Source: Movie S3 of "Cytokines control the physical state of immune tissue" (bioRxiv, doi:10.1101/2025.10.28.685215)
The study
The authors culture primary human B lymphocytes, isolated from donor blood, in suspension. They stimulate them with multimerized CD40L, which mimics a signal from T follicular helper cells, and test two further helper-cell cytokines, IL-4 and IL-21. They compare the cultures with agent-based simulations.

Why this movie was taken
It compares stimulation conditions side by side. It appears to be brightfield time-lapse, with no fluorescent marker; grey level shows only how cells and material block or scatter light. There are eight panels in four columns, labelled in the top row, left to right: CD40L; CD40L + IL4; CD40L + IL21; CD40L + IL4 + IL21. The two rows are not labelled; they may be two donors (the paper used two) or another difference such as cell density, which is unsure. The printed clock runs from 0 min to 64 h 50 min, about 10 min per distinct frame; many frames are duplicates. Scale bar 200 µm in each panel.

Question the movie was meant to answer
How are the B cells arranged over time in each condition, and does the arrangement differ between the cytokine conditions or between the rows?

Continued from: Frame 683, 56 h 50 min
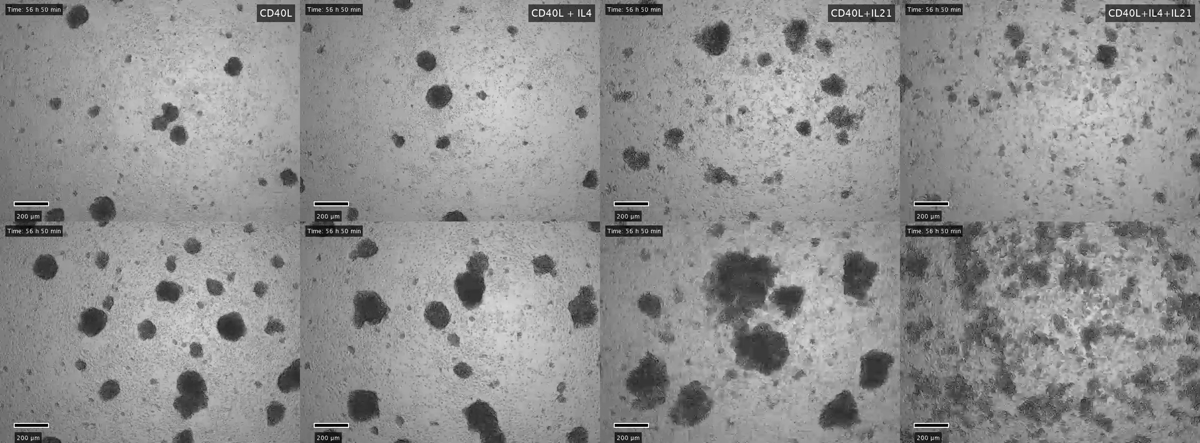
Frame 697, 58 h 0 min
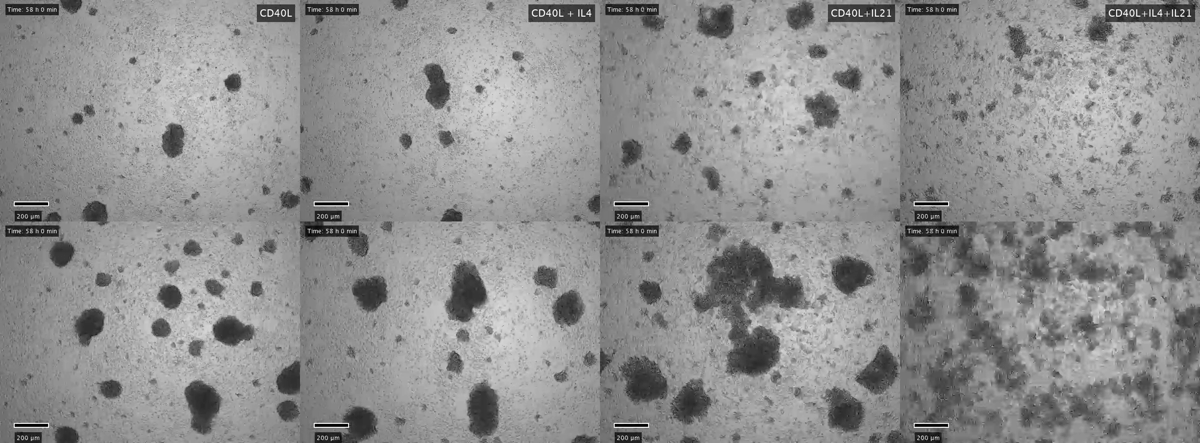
The B cells are converting last hour's approaches into joints. In lower CD40L + IL4, a round neighbour reaches the turning mass by about 57 h 20 min and shares a broad junction 20 minutes later, while the earlier pale lobe's waist fills in. The roughly 350 µm product stays notched and upright: the steady rotation has stopped, perhaps because the added clump brings drag or balances the torque.

In upper CD40L + IL4 the two central clumps finally meet and form a two-lobed body, while upper CD40L's trio becomes an oval within about an hour. Lower CD40L's large clump gains a smaller neighbour, and upper CD40L + IL21's neighbouring clumps consolidate.

In lower CD40L + IL21, the largest body takes in its compact neighbour by 57 h 40 min, and a narrow bridge of cells links it to the large clump below. It looks paler and more ragged, so it may be loosening or spreading toward its partners, though focus may contribute. Lower CD40L + IL4 + IL21 remains patchy, too blurred to judge.

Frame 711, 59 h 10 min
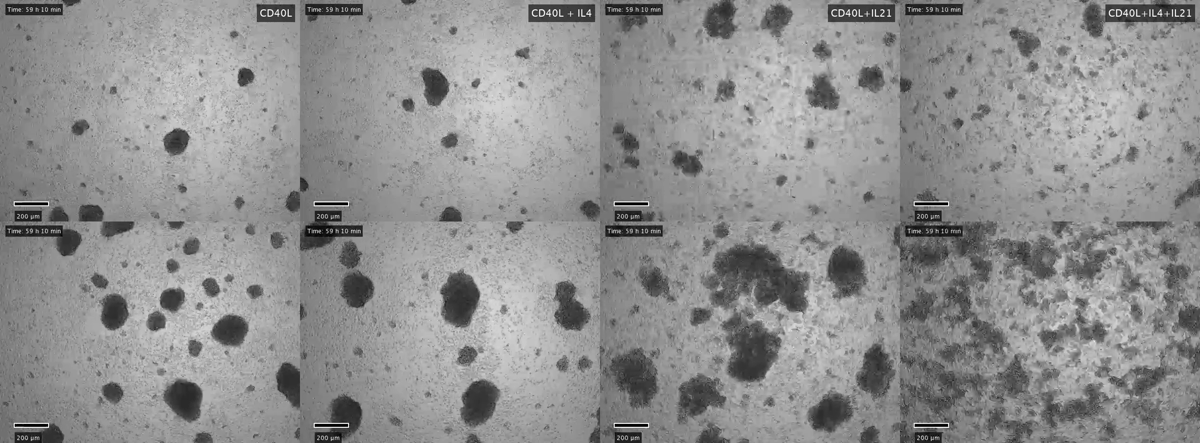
The B cells are mostly finishing fusions already under way, but one link gave way. In lower CD40L + IL21, the bridge parts from the largest body by about 58 h 10 min and remains as a blunt stub on the large clump below, which shortens over the next half hour. A small clump on the largest body's flank also comes free, by 58 h 20 min. Cells in the bridge may have been drawn toward the more compact partner, as cohesion would favour. Contact therefore does not guarantee merger. The largest body stays ragged and its newest neighbour remains a distinct dark lobe, so mixing there is slow.

Elsewhere rounding is quick. Lower CD40L's large clump absorbs its smaller partner by 58 h 20 min, and another takes in its tail. Lower CD40L + IL4's notched mass becomes a smooth oval without resuming rotation, while two neighbours join beside it. Upper CD40L + IL21 clumps meet by 58 h 40 min, and upper CD40L + IL4's pair loses its waist.

Lower CD40L + IL4 + IL21 still has irregular, connected masses in its sharper moments, so blur alone does not explain the branching.

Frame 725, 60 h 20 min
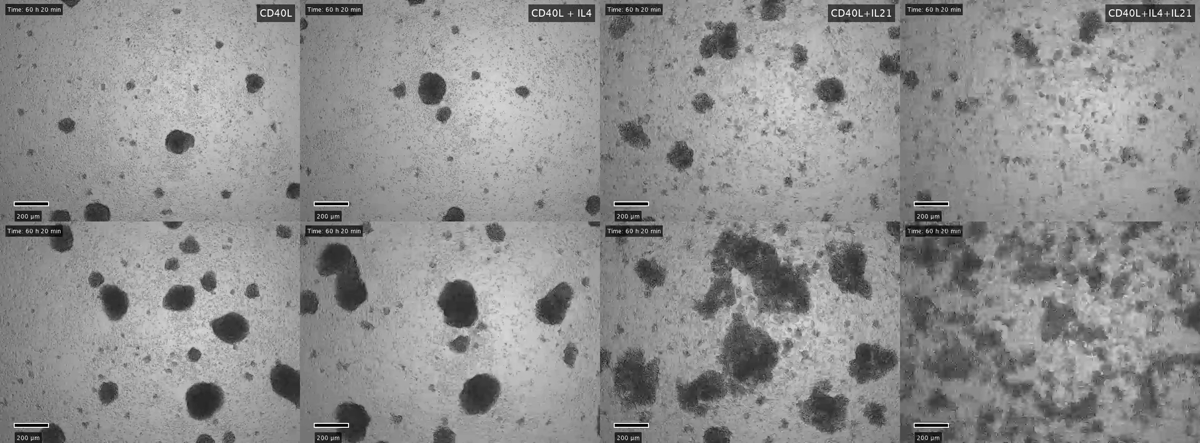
The B cells now show two outcomes of fusion: compact aggregates round up, while the largest body in lower CD40L + IL21 stretches into an arch. That body gains a ragged side limb, probably partly by recapturing by about 60 h the small clump that had come free from its flank, and its dark lobe blends in. Loose cohesion or pulling toward several partners could favour spreading over rounding. The gap to the clump below remains clear, so the lost bridge has not re-formed, but that clump now touches a smaller one on its other side.

In lower CD40L, a pair touches by 59 h 20 min and is a smooth oval by 60 h 10 min. Lower CD40L + IL4 joins a large clump to two others in a bent body of roughly 400 µm, and another pair loses its waist. Upper CD40L + IL21 pairs compact; upper CD40L + IL4's central body rounds as a small neighbour closes in.

Upper CD40L barely changes, and blur prevents judging the lower culture with both cytokines.

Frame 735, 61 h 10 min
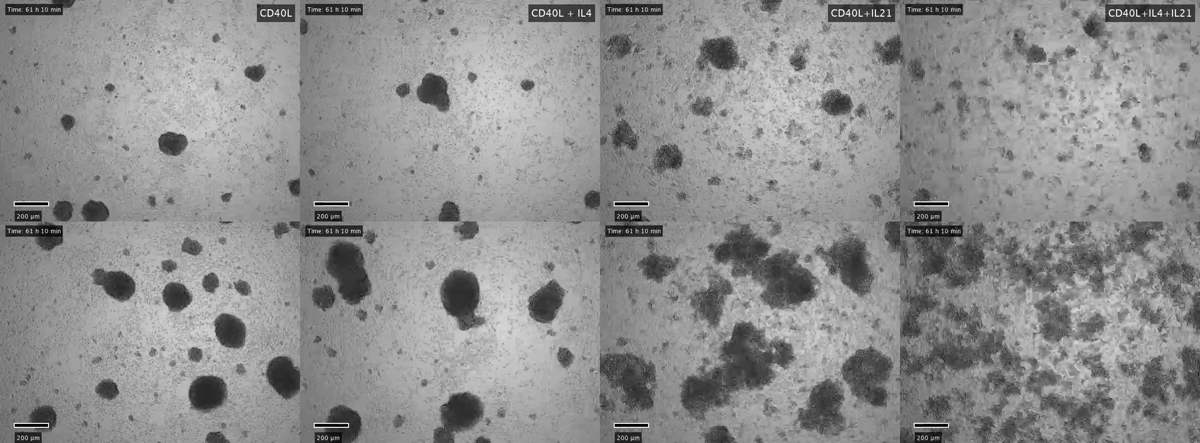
The B cells are still fusing clumps, but the largest body in lower CD40L + IL21 is loosening instead of tightening. Its side limb is separated by a clear gap by 61 h 10 min, and a notch now nearly divides the arch into two lobes. The capture I reported last time was therefore reversible. Weak cohesion at thin joints, or pulling by different parts of the mass, could explain this. Nearby, the large lower clump and its smaller neighbour form one broad, irregular aggregate, so adhesion has not been lost.

In lower CD40L + IL4, a small clump links with a satellite as it nears the large oval, then attaches as a ragged tail by about 61 h. Upper CD40L + IL4's small neighbour also joins the central body. Lower CD40L gains a side clump, while the upper CD40L + IL21 pair compacts.

Lower CD40L + IL4 + IL21, in its sharper moments, consists of many ragged clumps, some joined into irregular masses and others only close together; overlap and focus make the extent of the connections hard to judge.

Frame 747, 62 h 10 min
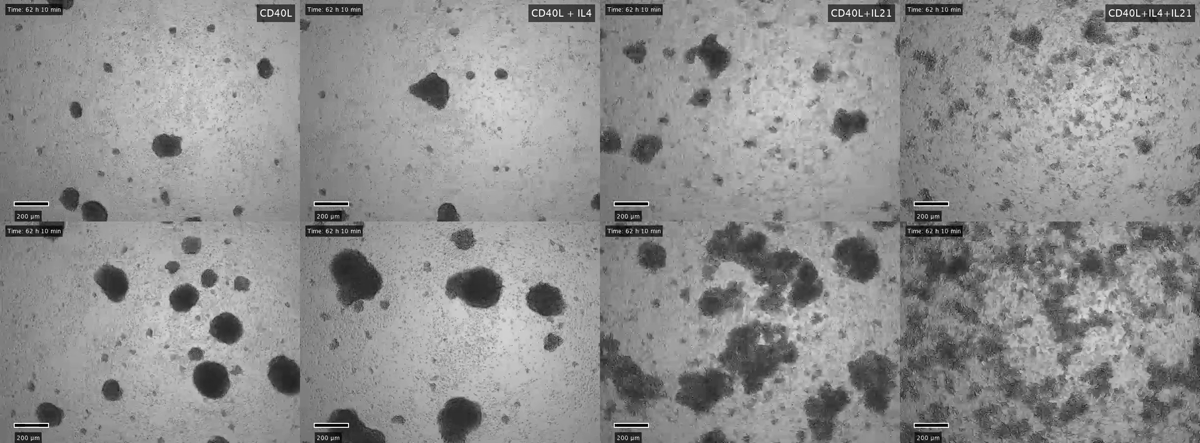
The B-cell aggregate with the ragged tail in lower CD40L + IL4, probably the one that rotated earlier, is turning again. Its tail and long axis swing together through roughly 90° in an hour, so the whole mass turns while the tail shortens into a blunt lobe. Torque from uneven crawling or a local current remains possible, and the earlier stop was only a pause. The bent body beside it takes in a neighbour by about 61 h 40 min and tightens.

In lower CD40L + IL21, cohesion works both ways: an upper clump rounds and darkens, yet the arch thins further and the broad lower aggregate opens a gap from its partner, with a pale hole inside. The joint I reported there last time was also reversible.

Lower CD40L's side clump loses its waist within about 40 minutes of contact but is still visible as a paler cap at 62 h 10 min, so outline fuses before its cells blend in. Upper CD40L + IL4's newest neighbour becomes a tapering tip, while two small clumps nearby draw about 150 µm closer. Lower CD40L + IL4 + IL21 stays ragged through focus shifts.

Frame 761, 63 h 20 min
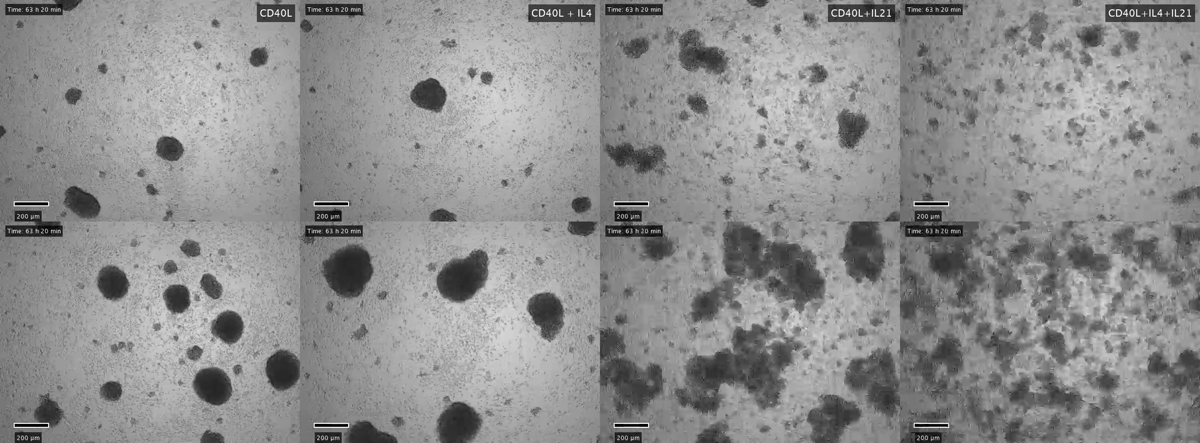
The B cells in lower CD40L + IL4 show how rotation can recruit partners. The turning mass swings its blunt lobe through roughly 120-130° in 70 minutes. The lobe touches a small clump by about 62 h 40 min and carries it around, so the new joint holds under rotation. The neighbouring aggregate captures a satellite at about the same time and then turns the same way, making a shared local current somewhat more plausible, though collective crawling still fits.

In lower CD40L + IL21, cohesion regains ground: the thinning arch becomes a thick, blocky body, and the broad aggregate below rejoins its partner by about 63 h and loses most of its hole. Last hour's loosening was therefore also reversible, and these masses remodel without rounding.

Two lower CD40L clumps fuse by 63 h, and an upper CD40L pair becomes one oval. Upper CD40L + IL4's central body absorbs its tip, while upper CD40L + IL21 clumps join end to end. Lower CD40L + IL4 + IL21 remains ragged; focus hides any real coarsening.

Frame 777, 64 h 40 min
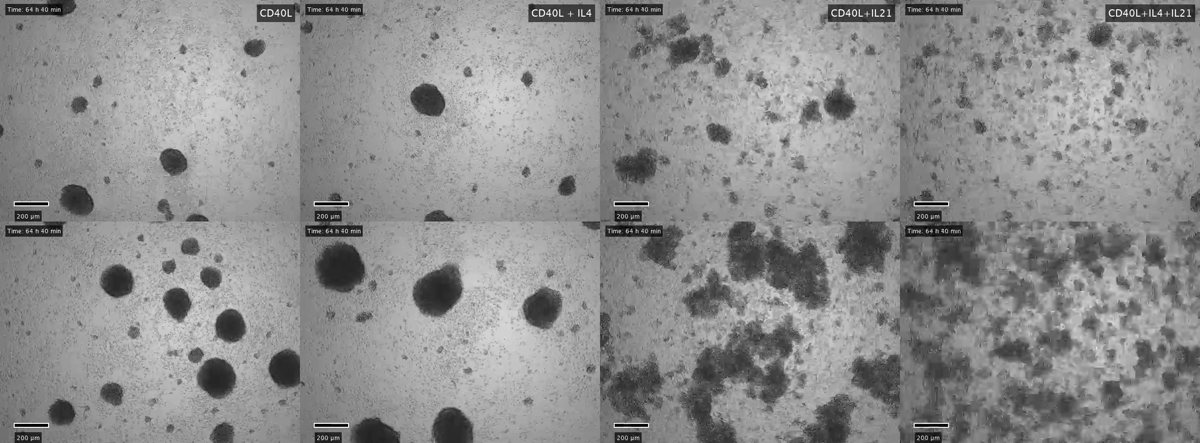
The B cells in lower CD40L + IL4 now round up while turning. The aggregate that recently captured a satellite swings its ragged tail through roughly 150-180° in 80 minutes as that tail sinks into a nearly smooth body. The larger mass beside it barely turns and slowly shortens its lobe, so the shared local current I favoured last time looks less likely; forces within each aggregate, or uneven floor contact, fit better.

Approach does not guarantee capture: two small upper CD40L + IL4 clumps steadily separate by about 250 µm. Lower CD40L smooths an irregular and an elongated clump. With CD40L + IL21, loosening now shows in both rows. In the upper culture, one large clump becomes ragged from about 63 h 40 min and sheds lobes, leaving a dark core among separate fragments by 64 h 40 min, while another stays compact; below, the broad aggregate opens again into a ragged arch.

Near the end, CD40L with or without IL-4 has mostly smooth, dense bodies among clear spaces. IL-21 cultures, despite clustering early, keep more ragged masses or small clumps in both rows, suggesting weaker or more dynamic cohesion. Blur at this moment obscures lower CD40L + IL4 + IL21.

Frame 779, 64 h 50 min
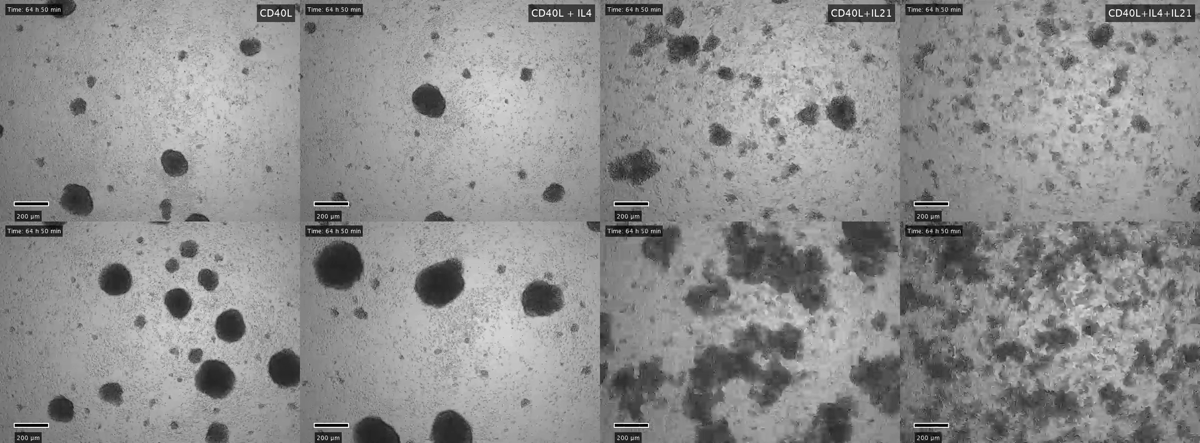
The B cells barely reorganise in these last ten minutes, as expected when fusions take tens of minutes. In lower CD40L + IL4, the smaller aggregate turns slightly again and its edge comes almost up to a satellite clump, while the larger one keeps its lobe. An upper CD40L + IL4 clump shifts about 50 µm, much more than its neighbours, so movement is still local. The lower culture with both cytokines is sharp enough to show many ragged, partly joined masses.

CD40L alone was enough for clustering. IL-21 sped its onset, most strongly with IL-4 in the upper row and without it in the lower, but the IL-21 cultures end looser, the upper ones with many small clumps or fragments and the lower ones with broad, irregular masses; without IL-21, cells form fewer, smoother bodies. Lower-row aggregates are generally larger, fitting more frequent encounters at higher density, though donor could matter. IL-21 probably alters cohesion or motility, but adhesion, division and death are unmeasured.

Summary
CD40L, standing in for follicular helper T cells, makes dispersed B cells cohesive, probably through LFA-1–ICAM-1 adhesion, as in B cells driven by a viral CD40 mimic (PMC5705804), although no molecule is marked here. At 0 min the cells were mostly single. Small clumps appeared at about 3–4 h, earliest with both cytokines in the upper row; upper CD40L alone gained clumps steadily from about 5 h, and lower CD40L only after about 10–12 h. In the study's Movie S1, cells with no stimulus, IL-4 alone or IL-21 alone form no large aggregates in 83 h, so CD40L is needed as well as sufficient. First clumps probably formed from existing cells, before most divisions.

Clump number fell first with both cytokines in the upper row, by 24 h, and later elsewhere. From about 29 h, whole clumps visibly met, fused and often rounded within one to three hours, the larger ones more slowly, as cohesive, mobile cells would. In Movie S2, dark and pale aggregates fuse and their contents blend over about ten hours, so such bodies can be fluid inside; its conditions are not stated here. By 40 h 50 min, lower CD40L + IL21 had the largest round aggregates, while lower CD40L + IL4 + IL21 formed pale, irregular masses. From about 56 h, lower CD40L + IL21 aggregates became ragged and some joints reopened. Cultures without IL-21 kept compacting into smooth, dense bodies. Division may have added bulk but was never resolved.

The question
The movie answers partly. Every condition goes from dispersed cells to aggregates, but the arrangement depends on cytokine and time. At 8 h 10 min, both cytokines lead in the upper row (about 80 clumps against 35 for CD40L) and CD40L + IL21 in the lower (about 80 against 11). At 40 h 50 min, lower CD40L + IL21 is the most compact lower culture. By 60 h 20 min and 64 h 50 min, CD40L with or without IL-4 has smooth, separated bodies in both rows, whereas IL-21 leaves more small or ragged clumps above and broad, irregular masses below. IL-4 does not prevent this looser arrangement when added with IL-21. Lower-row aggregates are generally larger, fitting the denser start at 0 min, but donor and density cannot be separated. One field per panel and blur in lower CD40L + IL4 + IL21 limit certainty.

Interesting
1. IL-21's apparent effect reverses. Lower CD40L + IL21 goes from round aggregates at 40 h 50 min to ragged, paler ones by 60 h 20 min. Culture age alone is unlikely: the same CD40L wells, followed in Movie S1, stay smooth and dense to 83 h. Cells may lose adhesion or move more, perhaps as they differentiate towards plasmablasts. I am fairly sure of the change, unsure of the cause. Test: time-resolved staining for integrins, CD38 and death markers, and IL-21 withdrawal at 40 h.

2. Joints can fail with IL-21. In lower CD40L + IL21, a bridge is lost by 58 h 10 min and another joint opens by 62 h 10 min, then re-forms by 63 h; in the upper culture a large clump sheds pieces by 64 h 40 min. The fusions followed without IL-21 held. Touching and stable cohesion may be separate steps. Confidence is moderate, as overlap could mimic contact. Test: confocal imaging of two-colour cells with LFA-1 blockade.

3. Aggregates with CD40L + IL4 rotate as units: the upper one at about 42 h 40 min to 43 h 30 min, lower ones from about 55 h. Collective crawling or local flow could drive this. I am confident in rotation, not mechanism. Test: track beads in the medium and inhibit actin or myosin.

